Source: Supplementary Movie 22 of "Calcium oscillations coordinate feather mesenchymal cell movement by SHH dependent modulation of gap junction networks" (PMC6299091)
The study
The authors culture pieces of back skin from chicken embryos, in which feather buds keep growing, and use live imaging, drugs and genetic tools to study calcium, ion channels, gap junctions and cell movement in the bud mesenchyme.

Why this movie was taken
It belongs to a set of films of stage H&H 34 buds treated with a calcium channel or gap junction blocker. From its place in the set this is probably 50 µM Nifedipine (blocks voltage-gated calcium channels), but the exact drug is not confirmed. Cells infected with a virus make GCaMP6s (green, brighter when calcium rises) and mCherry (red, a reference for expression level). Left: 3D rendering of the bud in a box. Right: pseudocolour image of the GCaMP6s/mCherry ratio; no colour key is printed, dark blue is the background. Confocal stacks were taken minutes apart; the printed clock runs from 00:00:00 to 09:08:20 (h:min:s). Scale bars 50 µm. Anterior and posterior are not labelled.

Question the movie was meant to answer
What does calcium activity look like across the bud over several hours under the blocker, where and when does it appear, and how does the bud's shape change?

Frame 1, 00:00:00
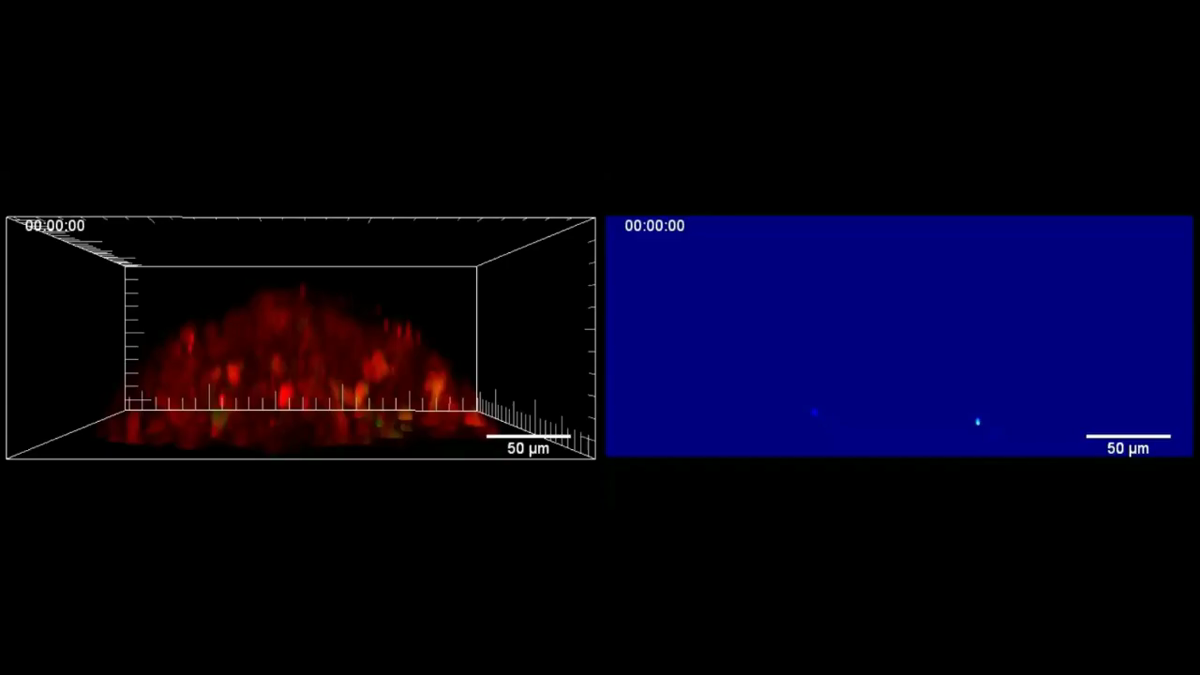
This is a stage H&H 34 chicken feather bud, a mound of mesenchyme under a thin epithelium. In normal development epithelial and mesenchymal signals polarise the bud along the anterior-posterior axis, and it grows from a low dome into an elongated, posteriorly leaning one as mesenchymal cells proliferate and rearrange. In many embryonic tissues, voltage-gated channels admit calcium and gap junctions let neighbouring cells share ions and small messengers, so activity in single cells can become coordinated and influence motility. The blocker, probably nifedipine, tests whether bud activity and shape change need such a pathway; nifedipine would spare release from internal stores and leave gap junctions in place.

At the start the bud is still a broad, low dome. mCherry marks infected cells through much of it, with expression varying greatly from cell to cell, whereas GCaMP6s is weak and mostly confined to a few cells near the base. The ratio map shows one small high-ratio spot and one much fainter one, both low in the bud, so most reporter-expressing cells appear to be at low calcium. That quiet could reflect the block or merely a pause between transients, since stacks minutes apart miss brief events and one time point cannot separate the two.

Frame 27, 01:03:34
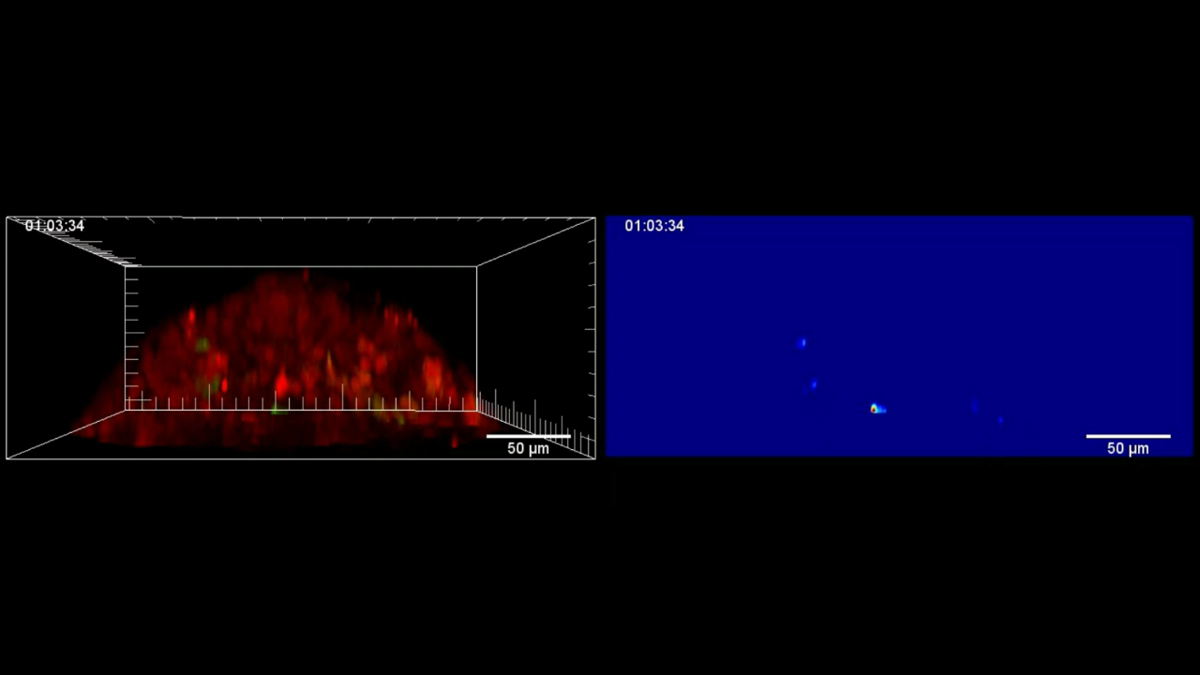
Scattered cells can still raise calcium under the blocker, but each does so on its own schedule. One low flank cell rises from about 8 min, stays high at 16 to 24 min, dims at 32 min, and rises again to its highest ratio at about 48 min before fading. The cell that was highest at the start falls to a faint level within 8 min. A cell or tight cluster at the central base appears by 24 min, reaches the top of the ratio range by 32 min and stays high past one hour, while another higher on the flank comes and goes. No wave spreads from any of them, and most mCherry-positive cells stay low.

If this is nifedipine, store release or unblocked channels could feed these rises, and the flank cell's second peak shows that one cell can refill and fire again. The long-lasting one might instead be a stressed cell, or one whose weak mCherry inflates the ratio. Stacks minutes apart would miss fast spread.

The bud remains a broad dome. Its tip and inner cells rise together by roughly 9 µm, more than a slight shift; growth and upward tissue drift would both carry them this way, and there is no clear lean.

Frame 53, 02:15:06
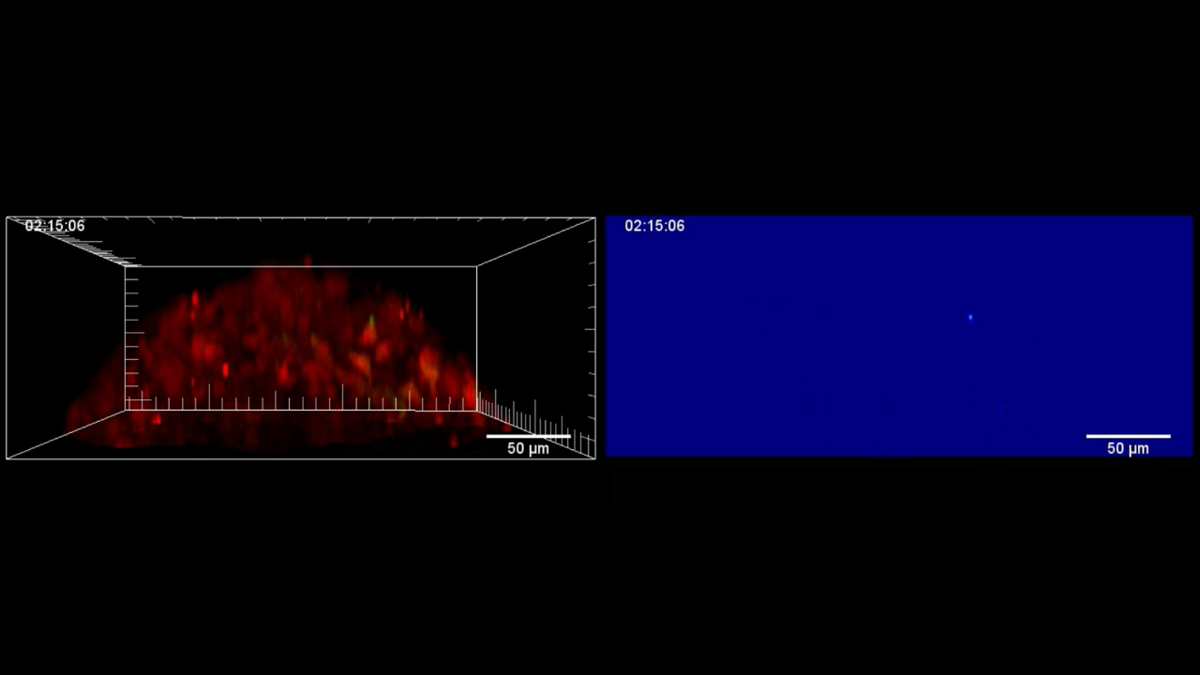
Calcium activity now comes as short bursts higher in the bud, some involving several neighbouring cells. The long-active cell at the base stays high to about 1 h 11 min, weakens at 1 h 19 min and is faint by 1 h 27 min, so a fixed ratio artefact from weak mCherry looks less likely, though a dying cell could also fade. A cell near the tip lights up at 1 h 19 min, before the basal cell has gone, and lasts to 1 h 27 min. A short row of cells follows on one upper flank at 1 h 35 min; the bud is silent at 1 h 43 min; and at 1 h 51 min a cluster and a separate, very high cell flare on the opposite flank. All are silent by 1 h 59 min, and only a small spot shows at the end.

My earlier "each on its own schedule" therefore needs softening: adjacent cells can rise in the same stack. Under nifedipine, intact gap junctions could share a store-release signal locally, but a common stimulus would look alike. These sites jump around the bud without building sustained activity.

The dome keeps rising, its upper cells by a further 7 µm or so, and it looks taller and broader than at the start. No lean is clear.

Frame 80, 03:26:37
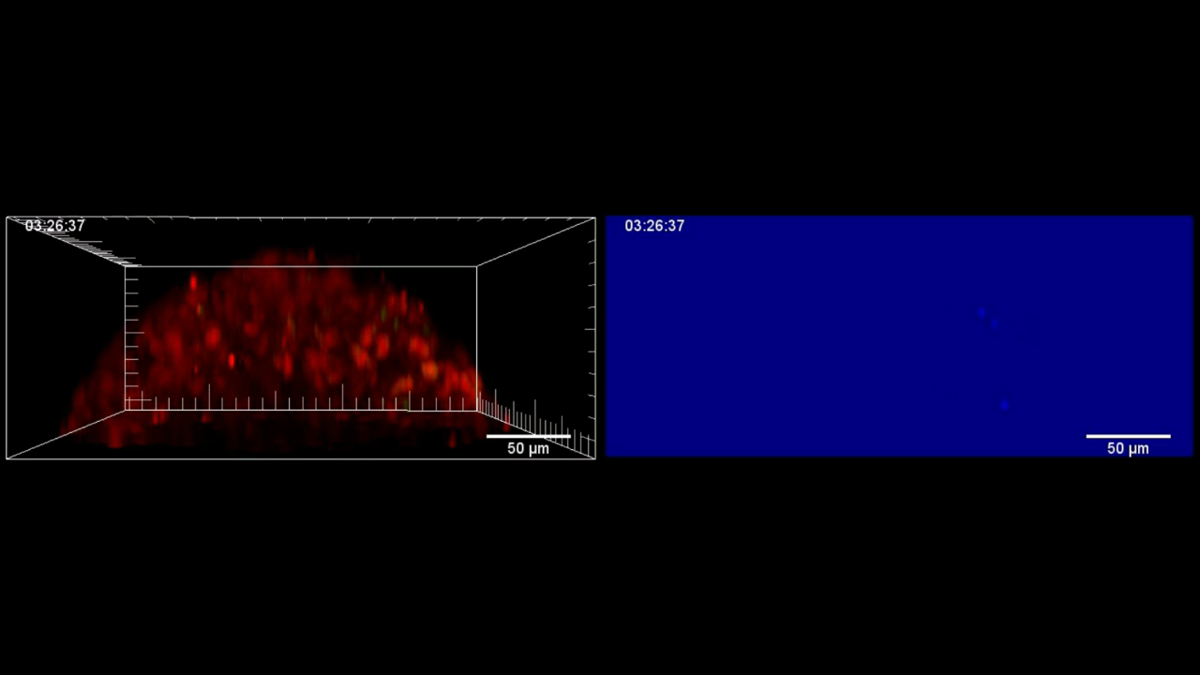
Calcium activity has thinned to brief, mostly weak rises, now nearly all on one flank. The upper-flank cell that was active at 2 h 15 min dims by 2 h 31 min, when a different cell about 10 µm away is on; both are gone by 2 h 39 min, when a cell lower down peaks once. A basal cell on this flank glows weakly from 2 h 31 min to 3 h 03 min, drops out, and is back at 3 h 19 min and 3 h 27 min. At 3 h 19 min it is joined by a sharper rise in one upper-flank cell and two fainter ones nearby, the busiest moment of the interval. This is not a travelling wave, because the sites are separated by silent cells. The block may leave only occasional store-fed transients, though calcium-poor medium or declining cell health could look similar.

Several bright mCherry cells on this flank also carry GCaMP6s but stay low in the ratio, so much of their glow probably reflects high expression rather than calcium. One of them, at the base, nevertheless gains GCaMP6s for a single stack at 3 h 19 min without lighting the ratio map, so modest rises in strongly expressing cells may go unseen there. These cells largely keep their neighbours, so rearrangement is slow. They and the tip rise by about 5 µm, with no clear lean.

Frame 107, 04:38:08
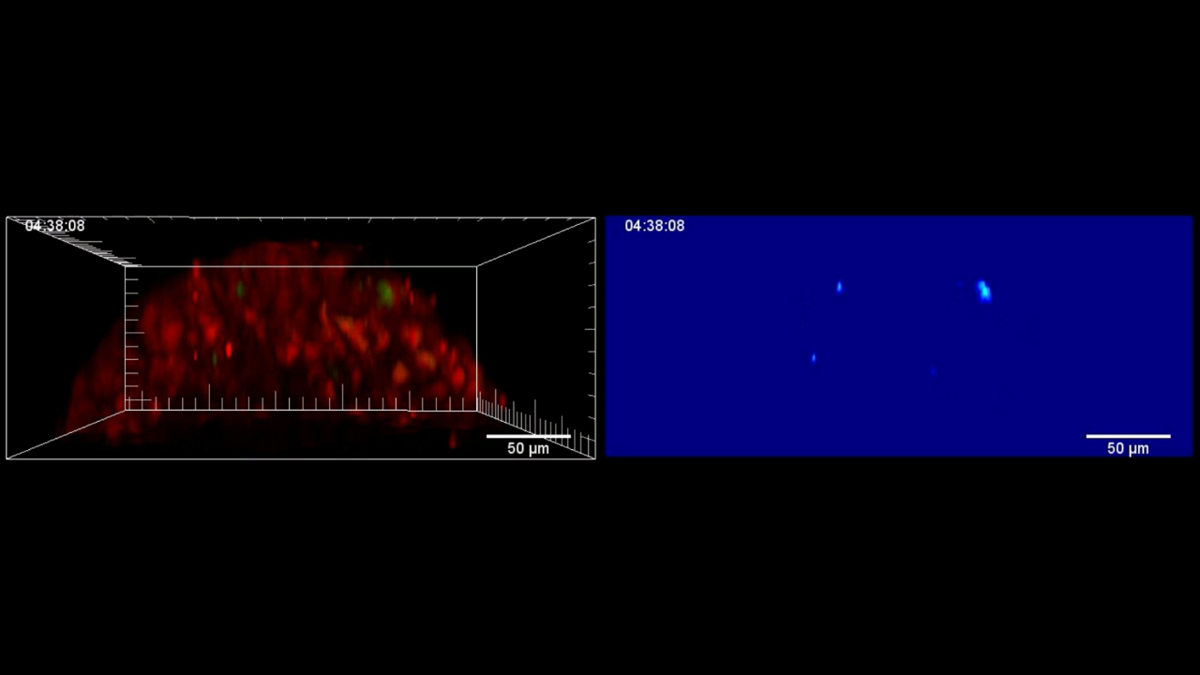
Calcium activity has not simply run down: the bud alternates between silence and scattered rises, now on both flanks. A cell on the opposite upper flank begins weakly at 3 h 43 min and peaks in a strong transient at 3 h 50 min, with a weak one at the central base; both are gone by 3 h 58 min. The bud is silent at 4 h 06 min, shows weak single-cell rises at 4 h 14 min, and is silent again at 4 h 22 min. Eight minutes later a large cell or adjoining pair flares on the upper flank and grows stronger by 4 h 38 min, with two smaller cells active on the other side. Silent tissue separates them, so no wave is evident, though these gaps could hide one. Under nifedipine, store release probably suffices for such rises; incomplete block is also possible. The flaring site carries little mCherry, which may exaggerate its ratio, but its sudden GCaMP6s increase supports a real rise.

Marked flank cells and the tip rise together by about 5 µm, suggesting slow growth or drift. One basal cell rounds up, but neighbours largely persist. The flattened top may be clipped by the imaged volume; no lean is clear.

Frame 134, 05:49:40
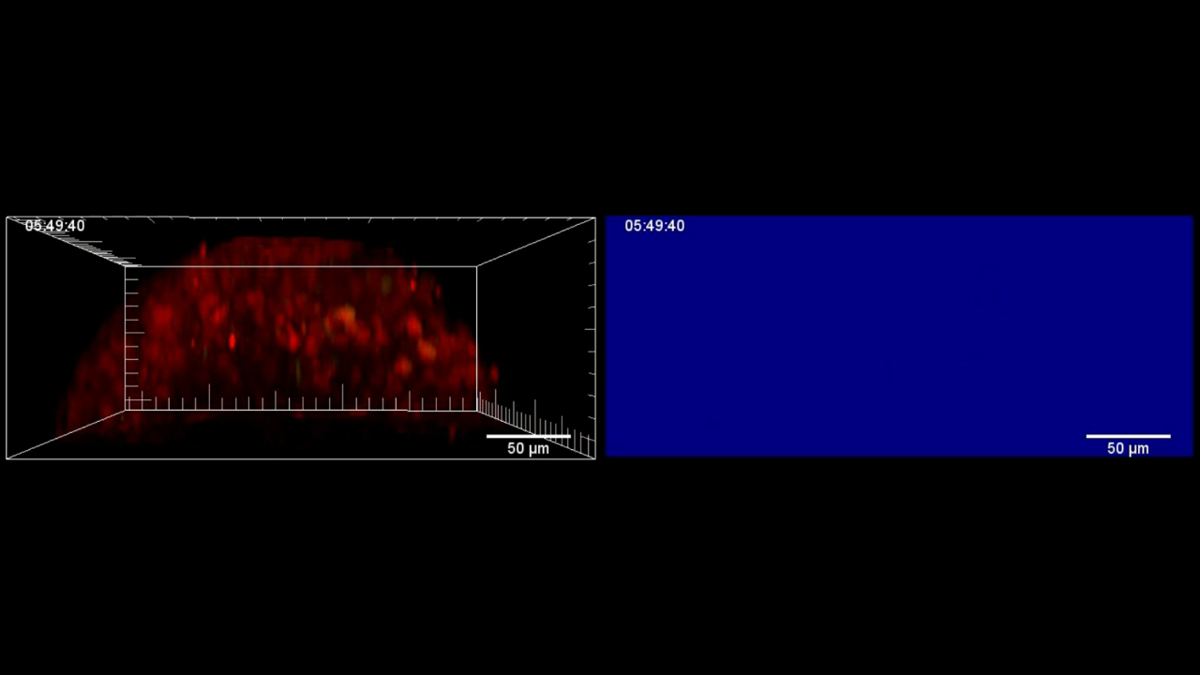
Calcium activity runs down from several scattered transients to silence, with two cells showing that rises can be prolonged or recur at one site. At 4 h 46 min five or six separate cells are active, including one near the tip and one deep in the centre. A mid-flank cell, already weakly active, peaks then, is still high at 5 h 02 min and is off by 5 h 10 min. The bright mCherry cell beside it shows no GCaMP6s rise, so the signal does not visibly recruit that neighbour. The opposite upper-flank site fades to almost nothing by 4 h 54 min, then climbs again from 5 h 10 min to a second peak at about 5 h 18 to 5 h 26 min and declines over the next quarter hour. Such recurrence, about 45 minutes after the first flare, suggests intermittent store release and refilling, or incomplete block; my earlier picture of sites simply jumping around was too simple. A weak deeper cluster joins at 5 h 34 min, but by 5 h 50 min the ratio map is empty, although faint GCaMP6s persists in a few cells.

Marked cells inside the bud and on the flanks rise by a similar 5 to 6 µm, so growth cannot be told from drift, and no lean is clear. The deep core's mCherry has dimmed to about two-thirds of its starting level while the flanks stay bright, probably because the core now lies under more tissue; quiet there is weaker evidence of low calcium.

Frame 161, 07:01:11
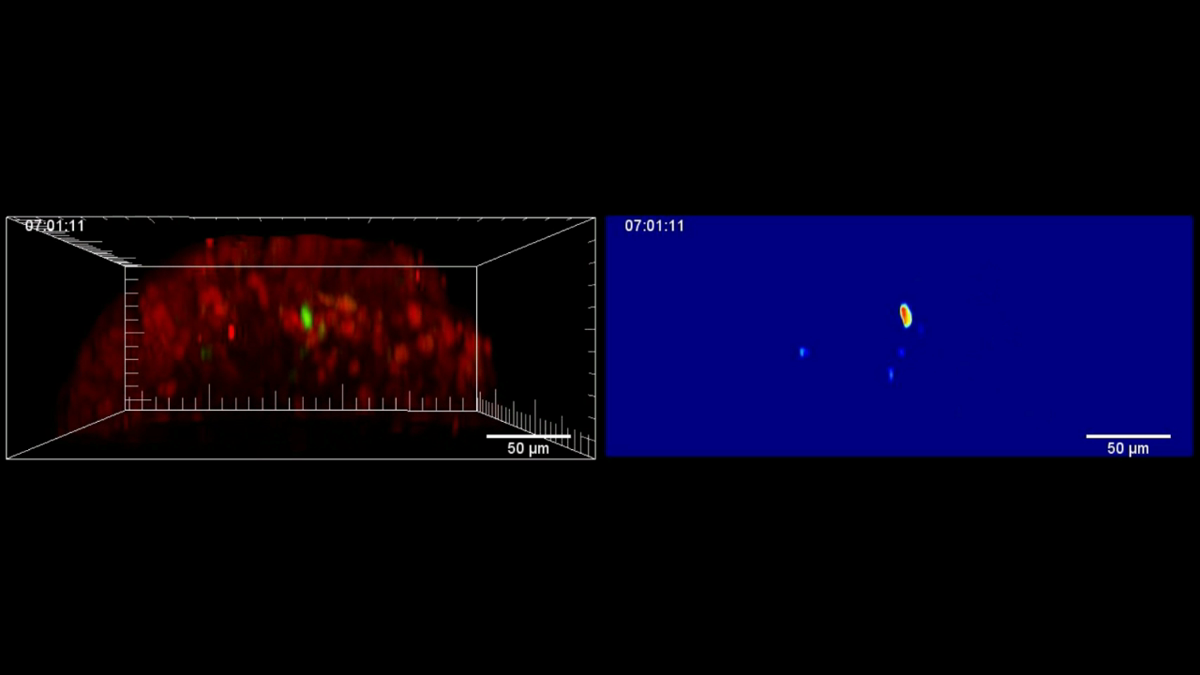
Calcium activity shifts from fleeting rises to sustained elevations in a few cells, dominated by one deep in the bud's centre. Weak rises along the base at 5 h 58 min are gone eight minutes later, and the bud is silent to 6 h 13 min. The central cell begins to gain GCaMP6s at 6 h 21 min, is already at the top of the ratio range at 6 h 29 min and stays there to 7 h 01 min. A few faint sites just below it persist nearly as long. If this is nifedipine, intact gap junctions could let these neighbours share a weak store-release signal, but a common stimulus is equally possible. The elevation does not spread outward. Such a long plateau could also mark a calcium-overloaded, stressed cell. It is not wholly alone, however: a small flank cell rises sharply at 6 h 45 min and is still moderately high at 7 h 01 min. By contrast, a cell or adjoining pair with little mCherry on the other flank is active only at 6 h 37 min and off eight minutes later.

Marked cells rise roughly 4–8 µm and largely keep their neighbours, consistent with slow growth plus drift. The top hardly rises, perhaps because it is clipped, and no lean is clear.

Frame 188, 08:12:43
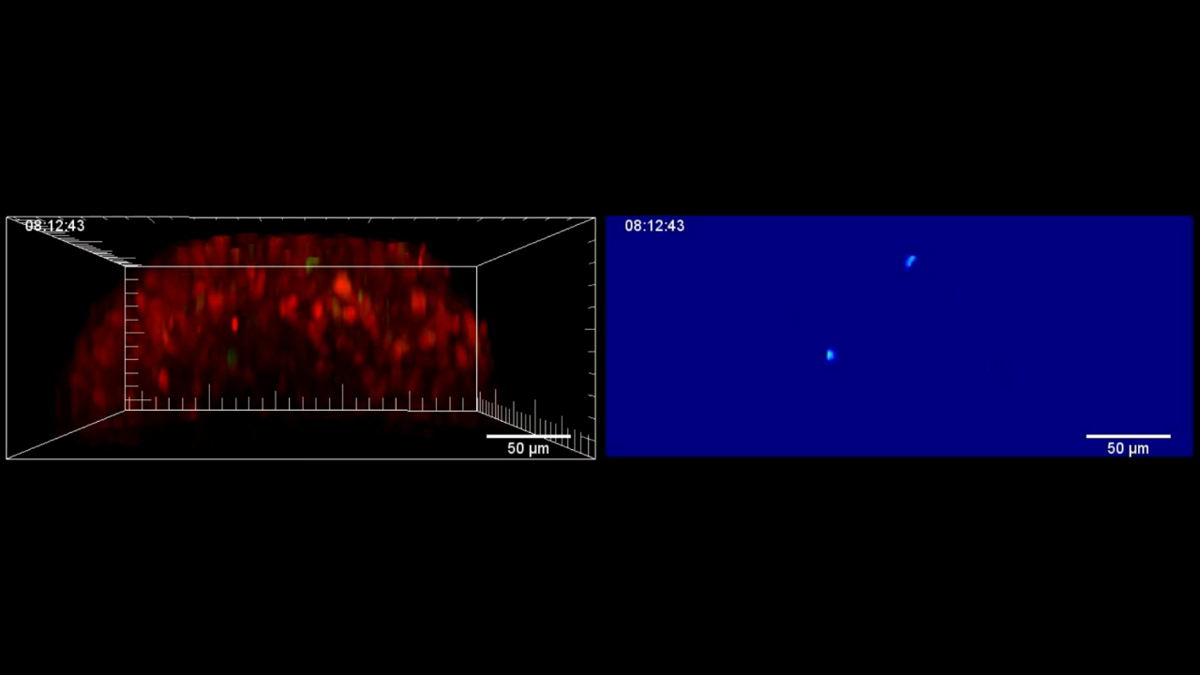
The central cell's calcium plateau ends, and the bud returns to weak, isolated rises. The cell stays at its peak ratio to 7 h 25 min, dims by 7 h 33 min and is essentially off by 7 h 49 min, when the whole map is almost silent. Its GCaMP6s, though, falls by about a quarter as early as 7 h 09 min together with its mCherry, so the flat ratio partly reflects loss of both reporters. An elevation of nearly an hour far outlasts a typical single transient. It may be merged store-release pulses or slow clearance, but a stressed cell that loses its reporter or leaves the well-imaged depth would look similar. No neighbour takes over as it fades. The small flank site active since 6 h 45 min fades by 7 h 25 min, an adjacent cell spikes at 7 h 33 min, and both are off by 7 h 49 min. At 7 h 57 min a cell near the tip is active, with tiny sites on the flanks; the bud is silent at 8 h 05 min; and at 8 h 13 min a cell at nearly the same tip position is active again, alongside a separate cell low in the bud.

Marked cells in the upper centre and deeper flank rise by a similar 6 µm or so, with variation from cell to cell, so the core is not clearly extending faster than its sides. The tip cell's flat upper edge supports my suspicion that the top is clipped, hiding growth there. No lean is clear.

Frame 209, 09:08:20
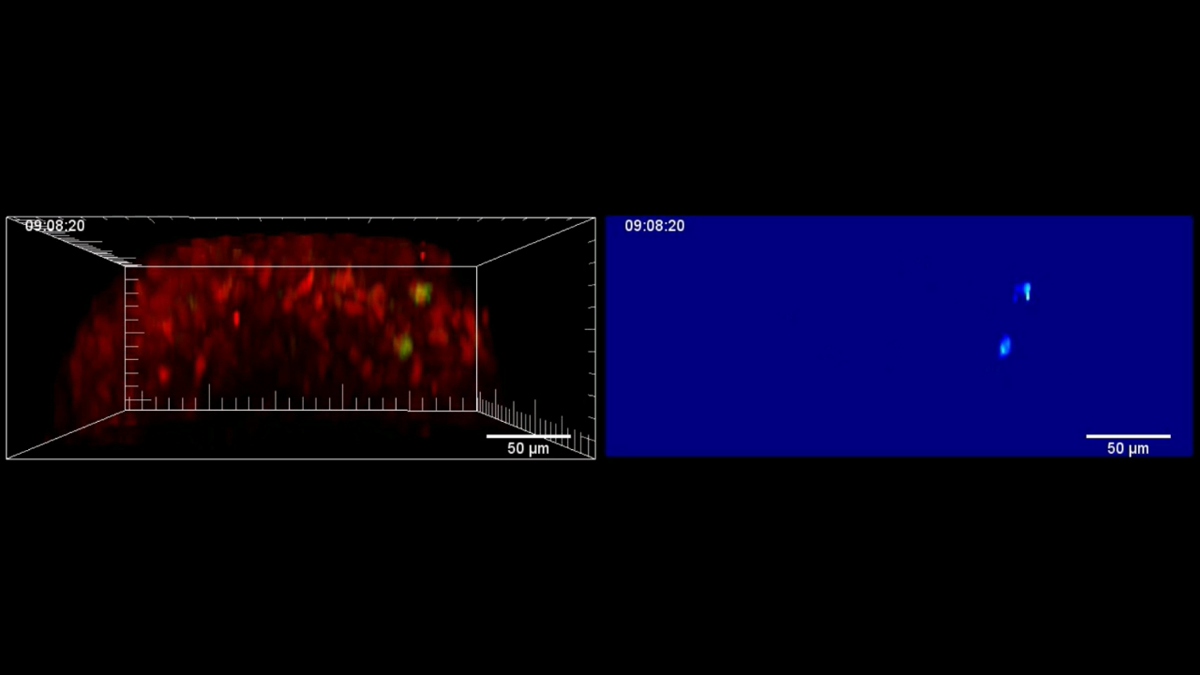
Calcium activity goes quiet, flares once on one flank, then returns nearby. The tip and low cells fade by 8 h 21 min, leaving one weak deep site, and the bud is silent at 8 h 29 and 8 h 37 min. At 8 h 45 min a very high signal appears on the upper flank beside a weaker one, with fainter sites deeper, but nearly all are off within 8 minutes. At 9 h 08 min two cells on this flank are moderately high, with silent tissue between them. The upper signal fills a strongly mCherry-positive cell just below the 8 h 45 min flare, which had lain where mCherry is weaker; the lower one also overlaps a well-expressing cell that had been low. Weak mCherry cannot explain either rise, so at least some bright, quiet cells remain responsive, and the recurrence belongs to the neighbourhood rather than clearly to one cell. If this is nifedipine, intermittent store release or incomplete block could produce such repeats.

Marked upper cells rise only about 2 µm, while one near the tip appears to stretch obliquely, perhaps migrating. After nine hours activity remains intermittent, without a visible wave or lasting active zone. The bud has risen but not leaned, which agrees with reports that nifedipine-treated feather mesenchyme moves upward without aligning along the anterior-posterior axis (PMC8214094). This fits a need for channel-fed calcium in polarising the bud, but one treated bud cannot prove it.

